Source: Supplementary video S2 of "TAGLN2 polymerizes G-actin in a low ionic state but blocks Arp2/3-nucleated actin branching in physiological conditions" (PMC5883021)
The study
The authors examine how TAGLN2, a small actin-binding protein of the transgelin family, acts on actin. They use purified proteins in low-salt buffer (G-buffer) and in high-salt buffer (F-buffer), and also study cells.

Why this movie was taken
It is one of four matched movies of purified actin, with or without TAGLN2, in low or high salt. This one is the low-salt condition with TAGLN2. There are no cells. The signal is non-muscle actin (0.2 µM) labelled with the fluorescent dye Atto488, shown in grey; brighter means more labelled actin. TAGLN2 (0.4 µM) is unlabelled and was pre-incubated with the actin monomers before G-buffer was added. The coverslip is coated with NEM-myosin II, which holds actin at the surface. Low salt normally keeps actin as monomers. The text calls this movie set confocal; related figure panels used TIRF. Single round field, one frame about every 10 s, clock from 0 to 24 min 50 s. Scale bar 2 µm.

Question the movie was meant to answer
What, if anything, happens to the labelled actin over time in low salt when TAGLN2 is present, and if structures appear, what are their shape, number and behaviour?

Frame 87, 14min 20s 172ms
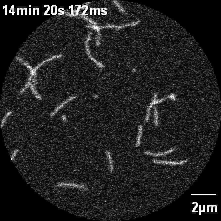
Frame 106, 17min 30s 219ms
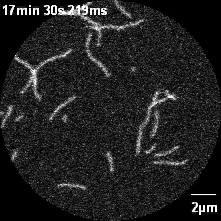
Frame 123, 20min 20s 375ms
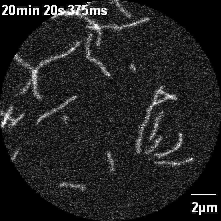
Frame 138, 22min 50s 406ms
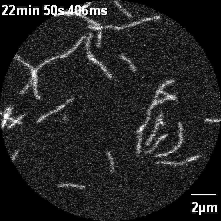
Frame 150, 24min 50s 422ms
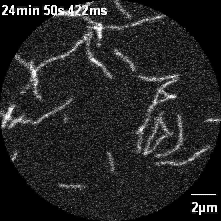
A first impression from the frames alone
Late elongation may exceed the subunit supply expected from 0.2 µM actin. Several ends lengthen at 0.3-0.5 µm/min late, compared with about 0.25 µm/min early. With the published on-rate cited in the notes (11 per µM per s), 0.2 µM actin gives 2.2 subunits/s. At about 2.7 nm per subunit that is at most about 0.36 µm/min even with no subunit loss. The fastest late ends lie above this, so slower dissociation alone would not explain them. Possibilities are faster addition with TAGLN2, addition of oligomers, a higher local concentration or evaporation. Part of some gains is loose tips settling, and the rates come from few filaments.

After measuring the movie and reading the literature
Fast late actin growth is not TAGLN2-specific
With TAGLN2 in low salt, three of six actin ends followed late in one movie briefly grew faster than the stated actin concentration should allow, but so did two of five in high salt without TAGLN2, so the excess does not point to TAGLN2.

Three limits come first. No sealed chamber, actin titration or replicate field is available, so the cause of fast growth is untested. Low salt without TAGLN2 stays almost empty, so the only growing control without TAGLN2 differs in salt. And the late speed-up I first doubted is partly there.

I traced filament ends from fixed points. Three of six ends followed late pass the proposed ceiling of 0.36 µm/min in their best three minutes at every threshold: the curved lower-right filament (about 0.40), the tip beyond the V and a mid-left filament (0.43-0.45). The straight lower filament, at about 0.2, never does, and its final gain is a one-frame jump of about 1 µm. Fast windows are about a tenth of all.

Four ends can be compared with themselves. Two are no faster late: the upper horizontal filament grew at 0.33, stood still for five minutes, crept, then grew at 0.32; the lower filament went 0.24, ten minutes' halt, 0.21. Two are faster: mid-left 0.21 to 0.40, upper-left arm 0.23 to 0.33. Late gains are therefore part resumption, part real acceleration.

Is it TAGLN2? In high salt without it (S3), two of five ends also pass 0.36, and growing windows have the same median, 0.26 against 0.27. Counting every detected end, S3 also rises with time, and its late ends are faster than TAGLN2's. Published constants for this tether predict about 0.1 µm/min at 0.2 µM; both movies exceed that. The budget is the likelier fault: Methods premix 0.2 µM labelled actin with Mg-actin, leaving total actin unclear, in a small methylcellulose drop. That is inference; evaporation and oligomer joining may contribute.

Pausing on NEM-myosin is already reported (PMC4375888). Figs 1, 2, 3 and 5 and the passages read give lengths, numbers, seeds and bulk curves, but no single-end rates or pauses.

What remains is small. Ends caught growing make up 27% of 188 end-windows in S2, 48% of 266 in S3 and 40% of 385 in S4, which suggests more idle ends with TAGLN2 in low salt. But crowding inflates S3 and S4, ends are re-counted, the S2 share is the same early and late, and two control checks missed their target. The paper's own suggestion, slow addition at growing ends, is not refuted. Blind tracing of every end in replicate sealed chambers, with actin titrated, would decide.

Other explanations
1. TAGLN2 raises the on-rate. For: C and G 0.43-0.45. Against: equal medians, S3 ends also pass the ceiling, S4 (2 ends) 0.25-0.41, late S2 slower than late S3. Salt differs between S2 and S3, so an effect offset by low salt is not excluded. About 10%.
2. Oligomer addition or annealing. For: sudden gains (A 149, G 150) and a filament about 3.4 µm long appearing at frame 150; the paper mentions TAGLN2-stabilised oligomers. Against: similar steps in S3 (s4 about 107, s8 88), and most growth is smooth. About 10% for part of the gain.
3. Evaporation or rising actin concentration, as a part of the main explanation. For: growing-end rates rise mildly in S2 and S3; G and E faster late. Against: A and D are not; S2 background is flat. About 35% as a contributor.
4. Field-wide depletion and recovery. For: S2 total growth dips to 1.4-2.0 µm/min at frames 46-110, then 2.3-2.5. Against: E and B grow meanwhile. About 7%.
5. Focus, threshold or display artefact. Explains the one-frame jumps only; C and G stay above 0.36 at thresholds 56-70. Under 5% overall.

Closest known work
PMC4375888 (opened, passages), nearest. On NEM-myosin, barbed ends grow at constant velocity with occasional pauses and pointed ends are mostly paused; kon 11, koff 1.6. It says pauses in Kuhn and Pollard 2005 and Fujiwara 2007 were put down to artefacts. Same: tether and stop-and-go growth. Left as new: only its occurrence with TAGLN2 in low salt, and rates above the nominal budget, which S3 shares.
PMC10216264 (opened, passages): PEG speeds elongation up to 1.7-fold, sucrose slows it. Same: the medium changes the rate. Differs: no TAGLN2, no methylcellulose in what I read.
PMC8060441, PMC10285543: transgelin reviews, search hits only, not opened.

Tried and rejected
My first reading, that late acceleration is not real and paused ends resume at their early speed: narrowed, since only 2 of 4 comparable ends fit. Hand-picked pause share (30-32% of S2 windows vs 0% in S3): biased by choice of ends and windows, replaced by the every-end count. Hand count of growth per filament: dropped as too rough. A's rate including frames 149-150: a jump. F after merging jumps and a drop-out. S3 s8 and S4 t9: joining jumps. S5 and S6: too dense, blank last frames. Searches for photo-dimer pausing and low-salt TAGLN2 rates found nothing closer.

